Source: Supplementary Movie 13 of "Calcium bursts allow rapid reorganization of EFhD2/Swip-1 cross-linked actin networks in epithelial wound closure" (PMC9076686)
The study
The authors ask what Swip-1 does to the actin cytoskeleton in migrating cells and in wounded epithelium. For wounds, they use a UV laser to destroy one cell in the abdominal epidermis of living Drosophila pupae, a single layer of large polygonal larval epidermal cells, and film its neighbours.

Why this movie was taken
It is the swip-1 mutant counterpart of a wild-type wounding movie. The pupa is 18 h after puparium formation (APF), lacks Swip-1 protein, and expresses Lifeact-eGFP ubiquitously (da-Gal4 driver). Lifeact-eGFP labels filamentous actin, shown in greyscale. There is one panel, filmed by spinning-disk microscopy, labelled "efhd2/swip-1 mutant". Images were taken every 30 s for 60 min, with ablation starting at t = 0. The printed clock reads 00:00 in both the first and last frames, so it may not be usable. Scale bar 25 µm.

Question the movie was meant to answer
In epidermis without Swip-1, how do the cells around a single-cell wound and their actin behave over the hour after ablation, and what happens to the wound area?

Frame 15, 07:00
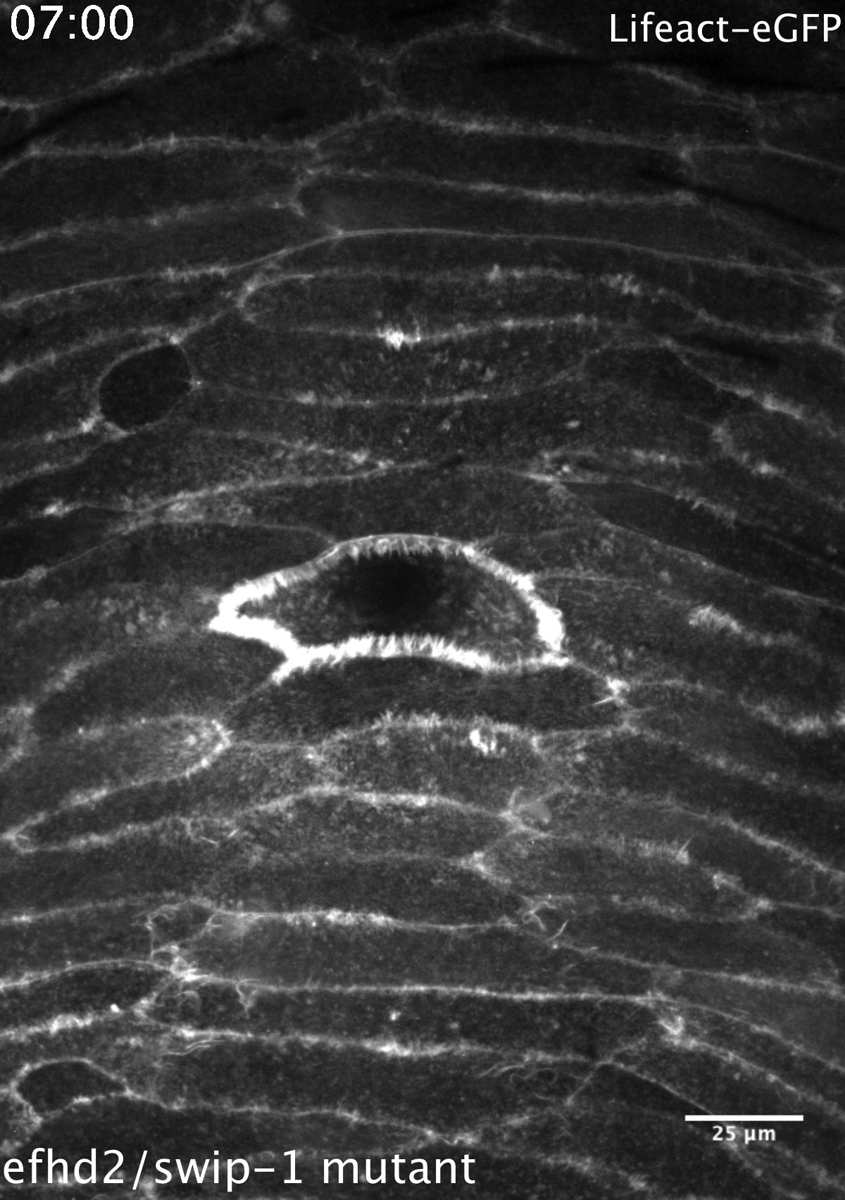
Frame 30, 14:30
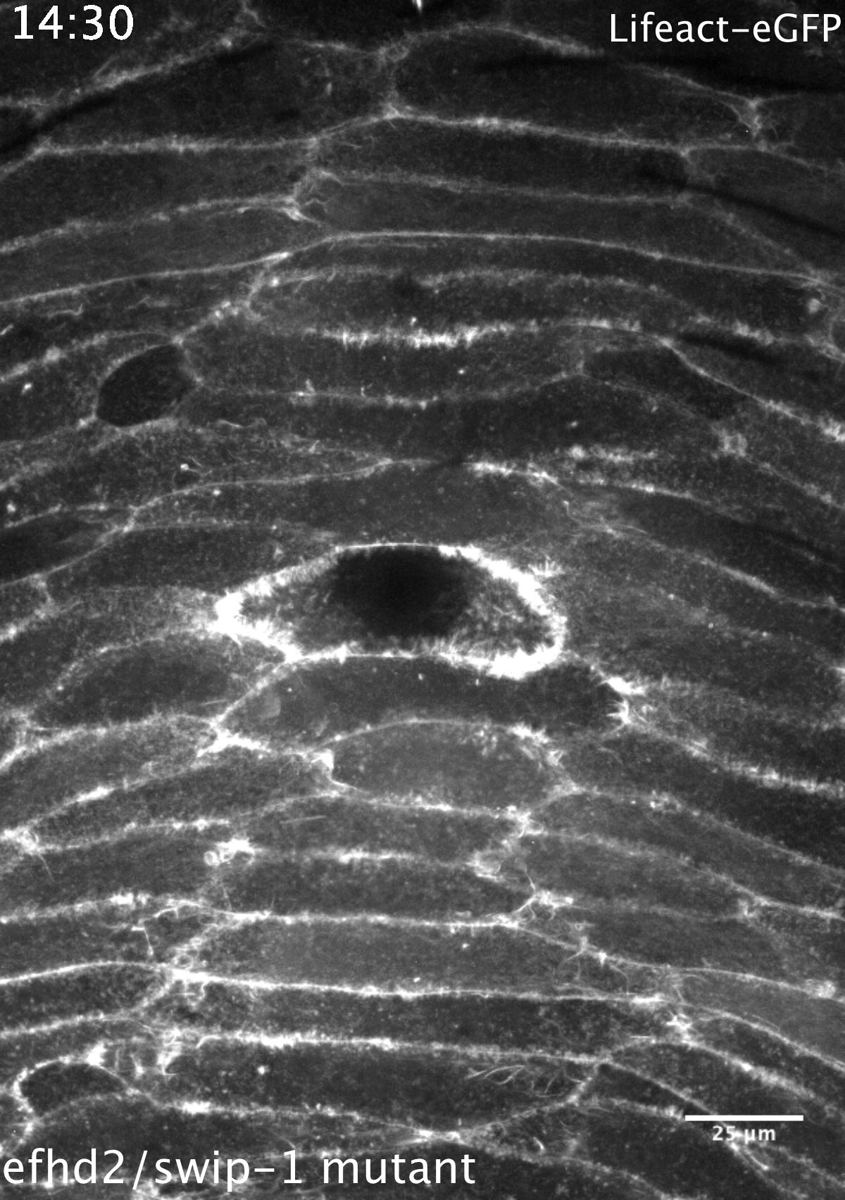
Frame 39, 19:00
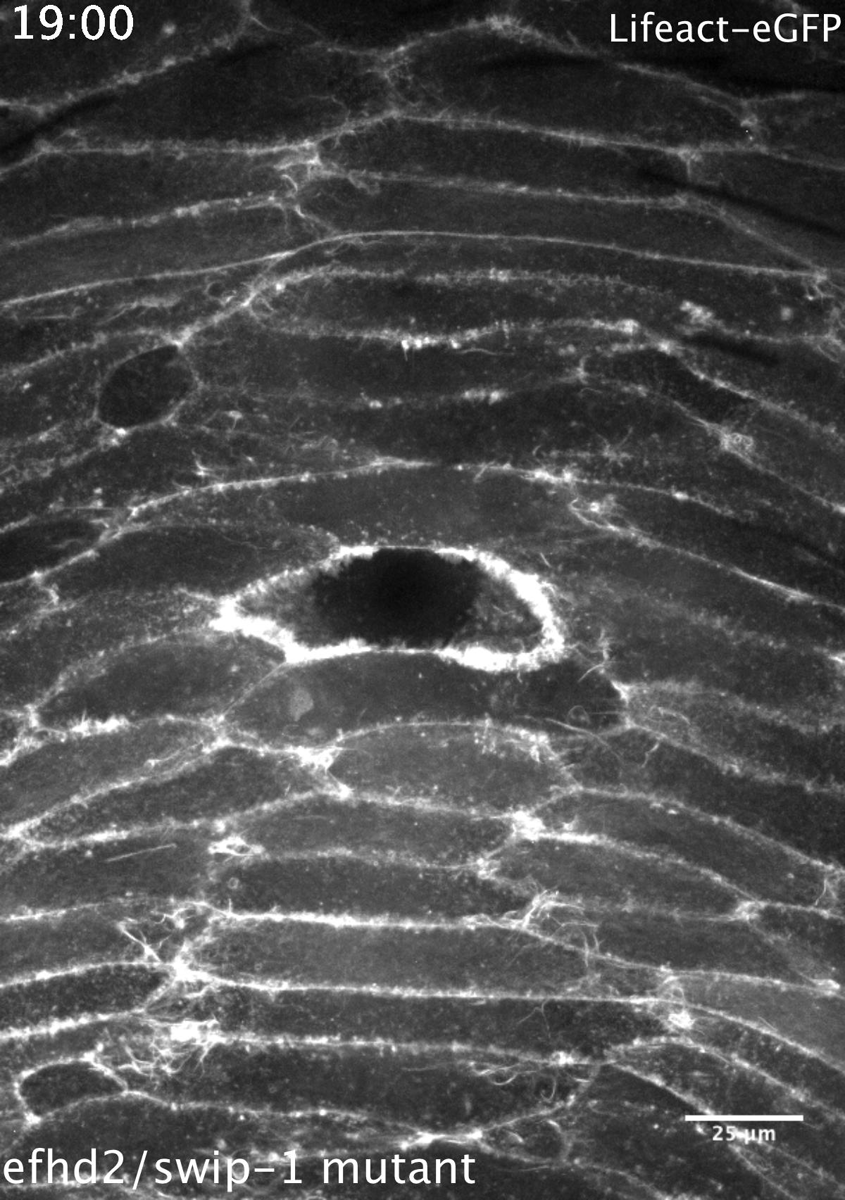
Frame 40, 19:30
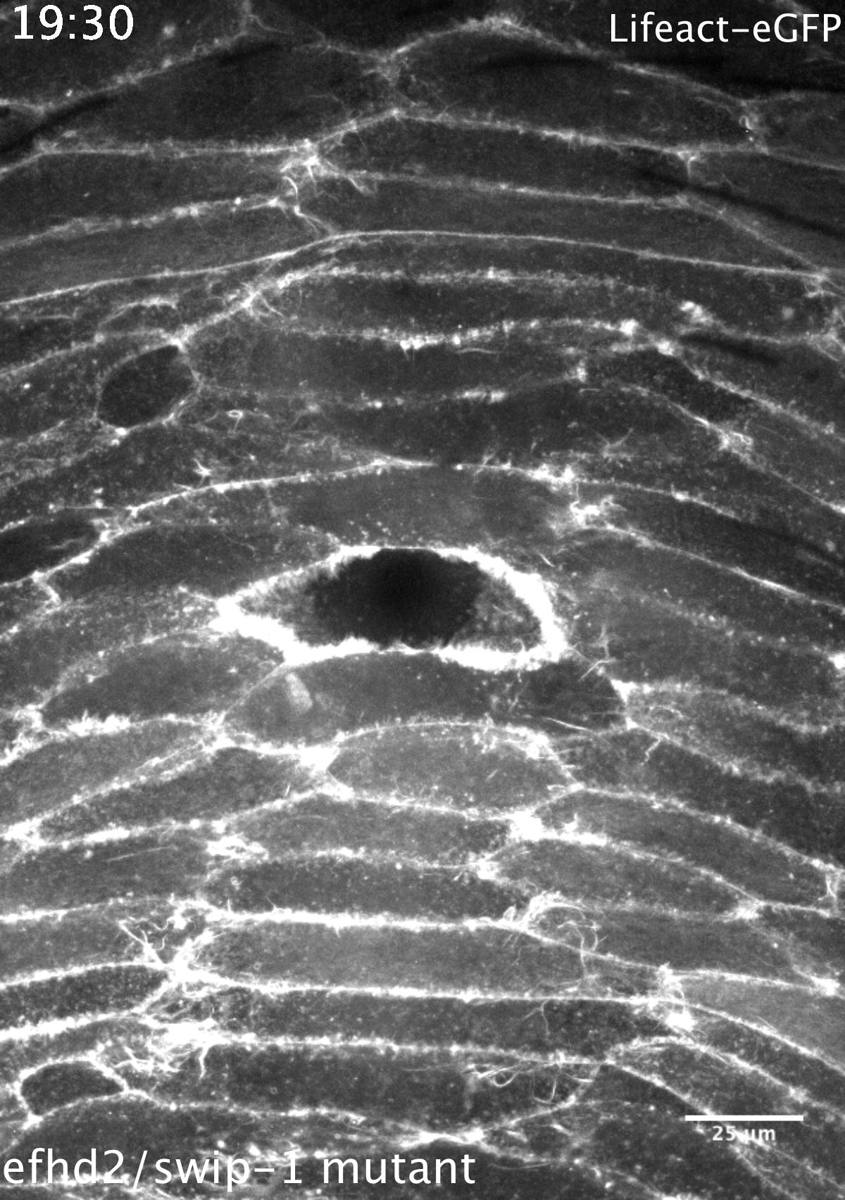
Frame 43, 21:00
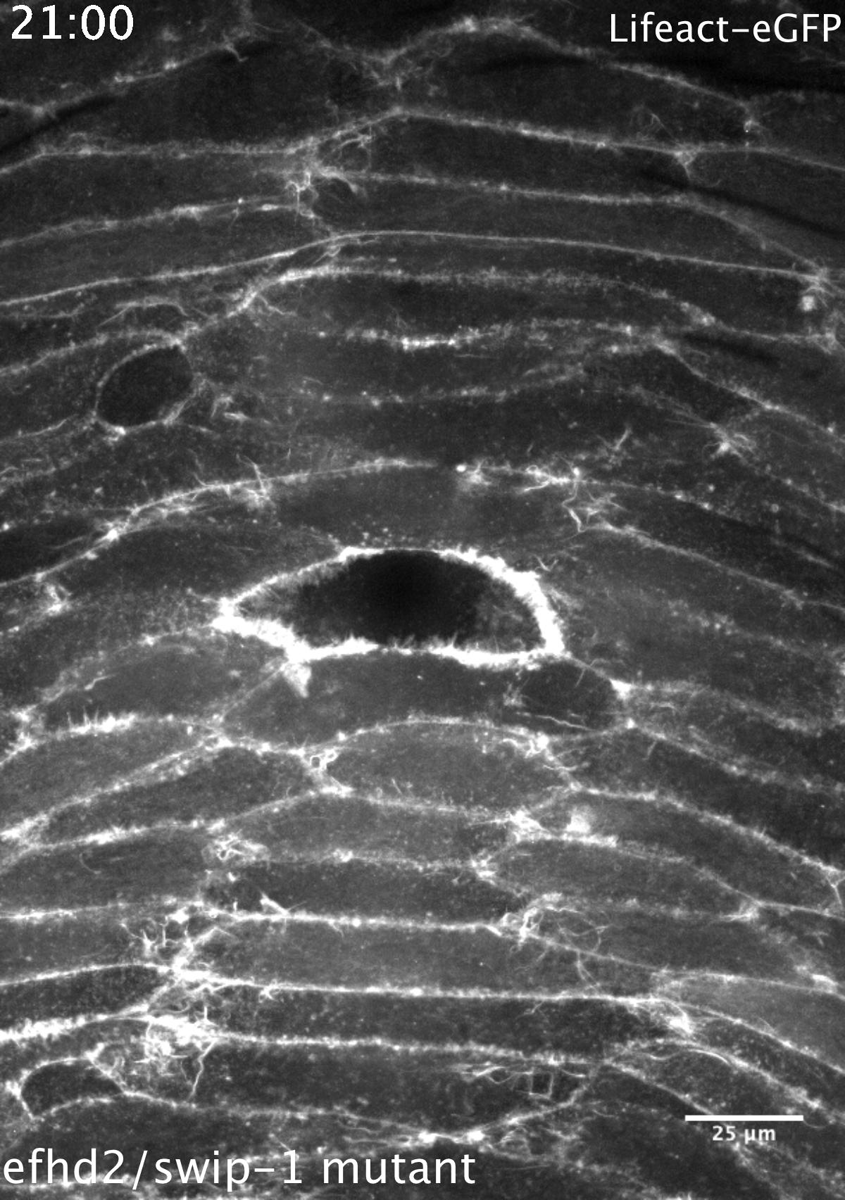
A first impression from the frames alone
The belt thins first where the dead cell's cortex has cleared, and stays thick where remnants remain. From about 08:30 to 18:00 the two thinnest stretches, the crown of the arch and the centre of the lower edge, are those touched by the expanding actin-poor zone. The left corner and right end still face granular remnants and keep deep, ragged actin. Neighbours may therefore need the dead cell's remains, or the surface under them, as a substrate for protrusion. That would be a local, mechanical explanation for a loss the notes mainly attribute to poor crosslinking without Swip-1. The match is imperfect: part of the lower left edge densifies beside the cleared zone by 19:00, and the right belt stays thick after its remnants vanish by about 25:00. Direct laser damage near the hit point could also weaken the adjacent edges.

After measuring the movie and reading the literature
Wound rim actin fades first beside cleared patch
In one fly skin wound lacking Swip-1, the actin rim thins first at the two places beside the laser-cleared part of the dead cell, but both had already grown to full depth over that clear area, so the dead cell's remains were not needed as a foothold there; the actual cause is untested.

The cause cannot be settled here: this is one mutant wound, with no varied laser position and no label for remnants, basement membrane or damage.

What is seen: when one epidermal cell is killed, its neighbours throw an actin fringe into the gap. In this wound the fringe thins first at two of two stretches beside the cleared patch: crown 21 to 4 px, lower centre 22 to 5 px by frame 25. Of four stretches still facing granular remnants, two deepened to 25-29 px, one held, and one (lower left) fell from 24 to 19 px. Depth and remnant signal correlate at about 0.9 by frames 25-31, and at 0.79-0.85 after subtracting the interior.

The proposed need for remnants as a foothold is not supported. Both thinned stretches faced the dark zone from frame 5 and still grew to full depth until frames 12-14; 101 of 104 early-cleared positions thinned, but a median 7.5 min after exposure. On the right, remnants cleared at about frame 46 and 0 of 75 positions thinned by frame 70. In the wild-type wound, fringes of 17-20 px formed over a dark floor; the Swip-1-eGFP wound looks the same by eye.

A plainer reading, about 50%, is that a transient actin burst ends first near the hit or in particular neighbours. Distance predicts depth as well as remnants do at frames 18-25. One row back, over an intact cell, actin also falls to half by frames 14-19 at 9 of 11 positions, so fading then is the ordinary course and persistence elsewhere is what needs explaining.

Several measurements go against this. At frames 31-39 partial correlations favour remnants over distance. The left arch and half of the lower right thin close to when they clear, although the left-arch loss shrinks with interior subtraction. The wild-type crown is slow to form rather than early to thin, and the wild-type bottom fringe, far from the hit, also declines. Second-row fading shows no spatial gradient. Neighbour damage is known for other laser wounds but not shown here. Remnants prolonging protrusion, without being required, stays possible at about 12-15%.

The source paper describes the rise, fall and instability of protrusions, and Fig 5b shows this uneven rim unmarked. What is new is only the map of where this one rim fades first.

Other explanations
A. Remnants needed as substrate (first reader), about 8%. For: spatial match from fr 16; left-arch and lower-right timing. Against: 2 of 2 cleared stretches first grew full belts over clear floor; right side 0 of 75 positions thinned after clearing; lower left thinned while still granular; belts over clear floors in 2 of 2 other movies.
B. Remnants not required but prolong protrusion without Swip-1, about 15%. For: default decline at fr 14-20 with longer persistence facing remnants; partial correlations at fr 31-39; left-arch and lower-right timing. Against: right belt outlives its remnants by about 12 min (median fr 46 to fr 70); lower left; left-arch loss shrinks when interior is subtracted; wild-type belts persist with no remnants.
C. Edge shape or cell identity, about 15%. For: crown thin stretch appears to fit one neighbour (by eye); thick parts lie at ends and vertices; crown becomes a smooth line, as concave edges favour (PMC12527913). Against: lower-edge thin and thick parts lie in one cell. Curvature not measured.
D. Imaging artefact, about 2%: survives normalisation, three thresholds and subtraction at fr 25-39.
About 10% is left for causes not considered.

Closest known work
Nearest: PMC9076686 (opened, source): same wound, rise and fall of protrusions, instability in mutants. Left as new: only the map of where along this one rim the loss comes first.
PMC8476025 (opened by passages; pulsed-laser damage zones, pupal notum): damage graded with distance from the focus, damaged neighbours survive. Same logic as the distance reading; no rim actin depth in the passages read, larger wounds, different laser.
PMC7810754 (opened by passages; MDCK extrusion): lamellipodia and discontinuous cables coexist around a dying cell, set by adhesion. Nearest to a local adhesion account; no clearing front.
PMC11519390 (opened by passages; same lab's assay, CYRI): same 5-10 min peak then actomyosin ring; no link to remnants in passages read.
PMC12527913 (opened by passages): convex edges crawl, concave edges form cables.
PMC4510701, PMC4309897: search result only, not opened.

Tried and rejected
Automatic contour failed (left corner only); replaced by a hand-placed spline. Automatic wild-type segmentation failed before fr 18; hand contour used for fr 1-28 (its last regions were cut from the printout and are not used). Bleaching or gain change rejected: segments in one frame move in opposite directions. A gradient in second-row decline was sought and not found at fr 16-20; later correlation (0.53 at fr 25) is on low residual signal. A bright second-row clump (x 465-505) was excluded from those correlations; it probably explains late half-times at x 480-500 (inference). Shift p values ignore that there are only two dark arcs in one wound.

